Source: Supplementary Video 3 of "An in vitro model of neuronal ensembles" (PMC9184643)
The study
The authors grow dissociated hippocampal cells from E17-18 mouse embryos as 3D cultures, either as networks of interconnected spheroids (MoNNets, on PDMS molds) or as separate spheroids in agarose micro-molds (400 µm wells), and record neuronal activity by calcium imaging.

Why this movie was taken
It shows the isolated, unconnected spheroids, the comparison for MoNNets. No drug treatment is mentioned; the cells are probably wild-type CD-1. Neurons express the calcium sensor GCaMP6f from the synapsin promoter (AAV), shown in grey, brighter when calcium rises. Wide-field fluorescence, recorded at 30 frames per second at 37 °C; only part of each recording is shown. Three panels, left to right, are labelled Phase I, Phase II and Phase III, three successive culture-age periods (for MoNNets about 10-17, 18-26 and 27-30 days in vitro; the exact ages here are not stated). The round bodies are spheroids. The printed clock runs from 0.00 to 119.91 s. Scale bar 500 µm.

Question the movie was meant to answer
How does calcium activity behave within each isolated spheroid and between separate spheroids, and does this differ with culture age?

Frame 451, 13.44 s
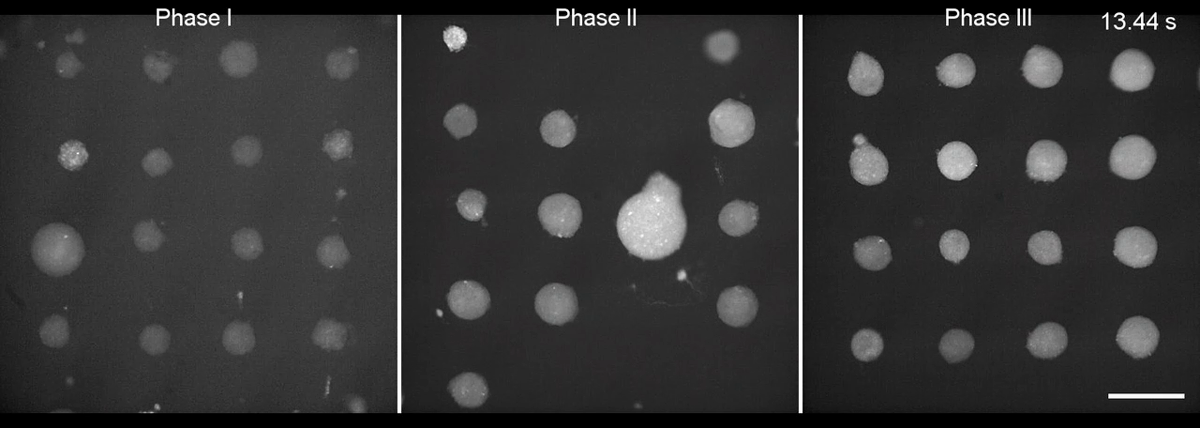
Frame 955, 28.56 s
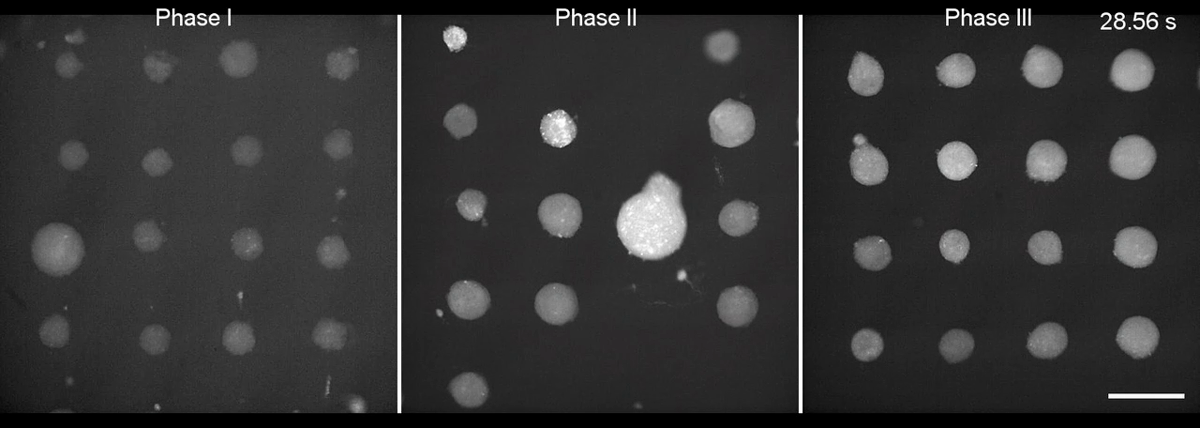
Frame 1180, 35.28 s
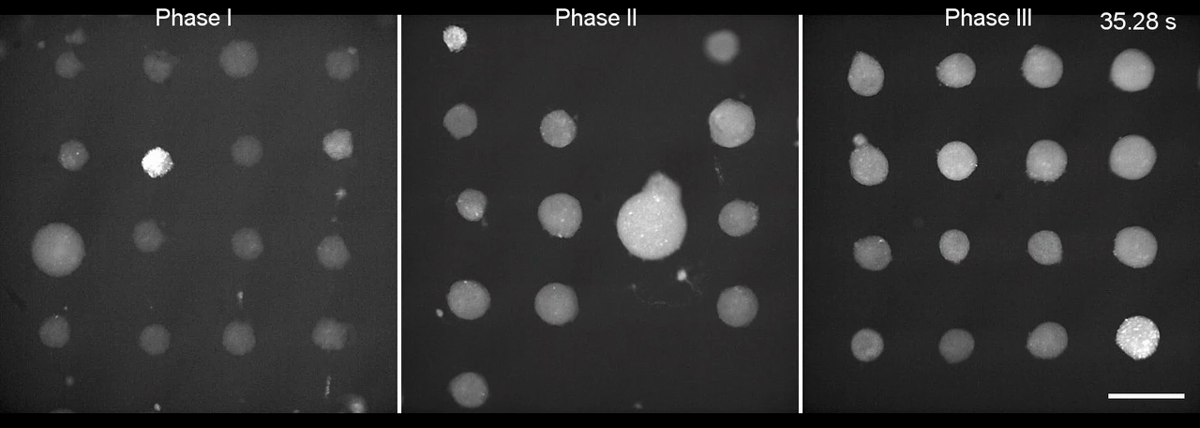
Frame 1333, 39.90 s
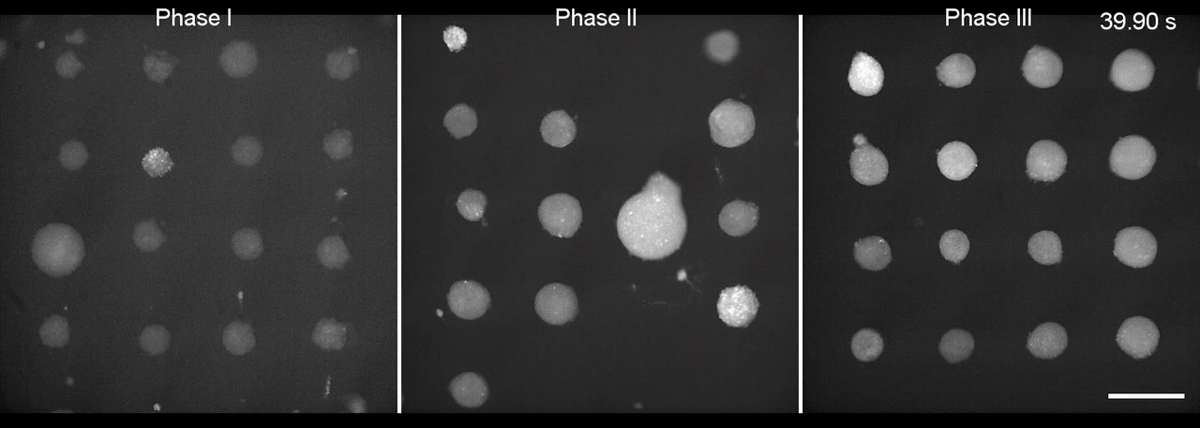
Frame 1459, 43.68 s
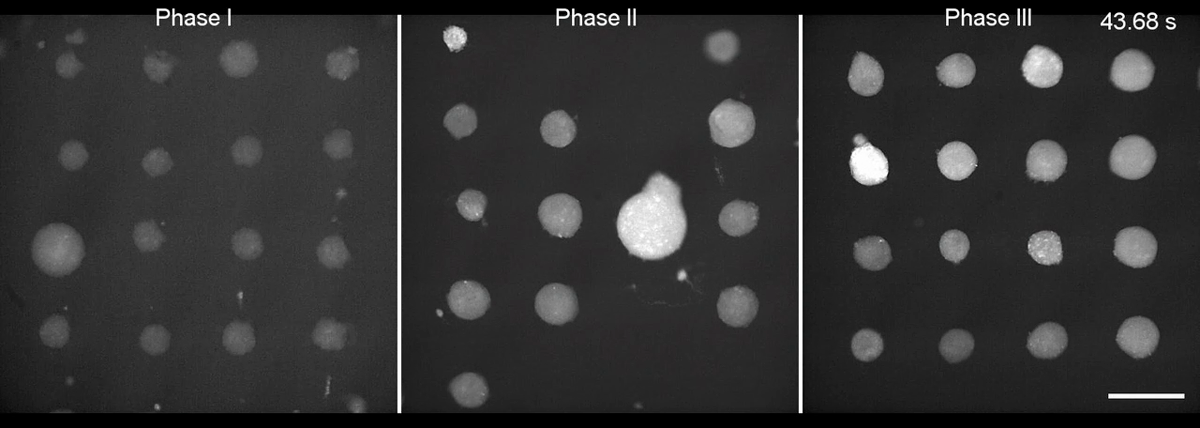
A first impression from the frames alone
The youngest networks have two event classes: brief weak spheroid-wide volleys and saturating long bursts. Phase I spheroids flash weakly over their whole extent for about half a second (about 70 events in the notes) and separately fire bright bursts lasting seconds. Phases II and III show almost only full bursts. Because the whole spheroid rises, the volley is probably a synchronous population event and not a few active cells. The notes suggest sparse excitation. Another possibility is giant-depolarizing-potential-like events driven by still-depolarizing GABA, which are known in immature hippocampus and disappear as chloride regulation matures. Their absence in older panels would then mark the GABA switch. Higher baselines in older panels could hide small rises.

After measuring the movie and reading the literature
Young brain-cell balls flash in two sizes
In one dish of young isolated balls of mouse hippocampal neurons, 8 of 16 balls gave both brief, dim whole-ball flashes and rare, far brighter bursts lasting seconds that were followed by a long pause, while the one older dish at each of two later ages showed almost only one burst size per ball.

Untested first: no isolated spheroid was given a drug, and each age is one dish. What follows separates what is seen from its cause.

Seen. In the Phase I dish whole spheroids fire brief volleys (73 events of 0.3-1.1 dF/F, median half-width 0.50 s, 14 of 16 spheroids) and bursts of 3.7 or more lasting 2-5 s (15 events, 9 of 16). One event of 144 lies between, and 8 of 16 spheroids show both. Saturation can only shrink that gap. The lower class is a broad continuum, and the large spheroid the reader named never makes a long burst in two minutes. At the sampled volley peaks every inner pixel rises, so a synchronous population event is the right reading within wide-field blur.

In older dishes, events below half of a spheroid's largest are 8 of 37 (Phase II) and 3 of 53 (Phase III), against 154 of 212 in Phase I. Brighter baselines do not hide them: injected events at 5% of burst height were found 98% of the time.

After long bursts in Phase I, the next event of 0.3 or more took 22.5-44 s in 13 of 13 cases, against a median 8.6 s after brief ones. Smaller events return from 13 s. This is not a general rule: Phase II and III spheroids repeat full bursts within 22.5 s in 13 of 20 and 9 of 35 intervals.

Cause, inferred. Depolarizing GABA fits poorly but is not refuted. In Phase I networks GABA-A blockers raise activity. In the one bicuculline video, small events fall from 226 of 384 to 18 of 431, replaced by large bursts every 6.2 s; vehicle stays at 64%. Small near-baseline events persist in Phase II and III networks, so they do not track age there. All of this is in connected networks. I favour (0.55) abortive discharges that sometimes escape into reverberating bursts, with recovery as known in hippocampal islands. The rapid bursts under bicuculline speak against simple exhaustion. Whether inhibition (0.4), excitation or dish differences explain the age contrast is open.

The paper reports rates and averaged widths for connected networks, not these classes in isolated spheroids. One raster figure could not be opened. The old-spheroid repeat in Video 1 is the same dish. The ingredients are known, so this is a new case of a known kind.

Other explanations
1. Brief volleys are GDP-like, driven by depolarizing GABA. Needed test: gabazine, bumetanide and NBQX on young isolated spheroids; cannot be run. For: young age, synchrony, rarity in the two older dishes. Against, in connected networks only: GABA-A blockers raise activity in Phase I (8 and 7 samples); bicuculline turns small events into large ones; small near-baseline events persist in Phase II (15 of 19 spheroids) and Phase III (15 of 25) networks, so they do not track age there. Not excluded. About 0.15.

2. Excitatory maturation alone makes every discharge escape. For: D-APV silences Phase I but not Phase II networks. Against: blocking inhibition alone gives nearly the same pattern in one network. About 0.3, can coexist.

3. Dish, density or size difference instead of age. One dish per phase, so nothing excludes it; Phase I spheroids are smaller and dimmer. About 0.3 for the age contrast.

4. Saturation, display or baseline artefact. Saturation can only shrink the gap; injections are recovered in older panels. Under 0.03.

5. Flicker or scatter between spheroids. Flashes are confined to single spheroids after background correction. Under 0.02.

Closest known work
Nearest: PMC4446271 (opened), hippocampal neuron islands. Same: seconds-long reverberation followed by recovery over 35 s, ascribed to synaptic depression. Differs: evoked by stimulation, 2-20 cells, no spontaneous brief class, no ageing. Left as new: spontaneous brief and long events within one 3D spheroid, the pause after long ones, and the rarity of the brief class in two older dishes.

PMC7391775 (opened): human organoids with early GDP-like calcium events reduced after day 40 with a GABA polarity switch. Same: early synchronous events decline in 3D tissue. Differs: human; no two-class split in the passages read.

PMC4641680 (opened): network events of many sizes with fatigue in cultured networks. Differs: flat cultures, electrodes; no age loss found in the passages read.

PMC6742722 (opened): receptor roles in bursts; cites longer late phases after GABA-A block. Differs: flat rat cortical cultures.

Abstract only: PMC6255825 (GDPs need excitatory GABA), PMC3795681 (near-constant network events under bicuculline), PMC5802926 (superbursts).

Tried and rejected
- My earlier figure of 0% small events after bicuculline came from a noise-scaled threshold that rose to a median 0.47 dF/F in that panel. With identical thresholds it is 18 of 431 (4%); the drop remains.
- A universal recovery of over 22 s: rejected by Phase II/III and bicuculline intervals.
- A pause of 22.5 s as an absolute floor: depends on the 0.3 threshold; 13-19 s in three cases at 0.12.
- Video 1 as independent repeat: rejected, same dish.
- Long bursts only early in the recording: 9 in first half, 6 in second.
- Brief amplitude set by previous interval: one of four spheroids at p=0.035 uncorrected, not claimed.
- Brief volleys as a few cells: not supported, but blur prevents cell counting.
- Flickers of about 1-2% in Phases II/III: at the level of correction errors; not counted.
- 'Rise' values printed in a check used a wrong column and are ignored.
- Connected networks: automatic masks, 0.28-0.35 s sampling, many small events inside longer activity, so half-second events are under-resolved.

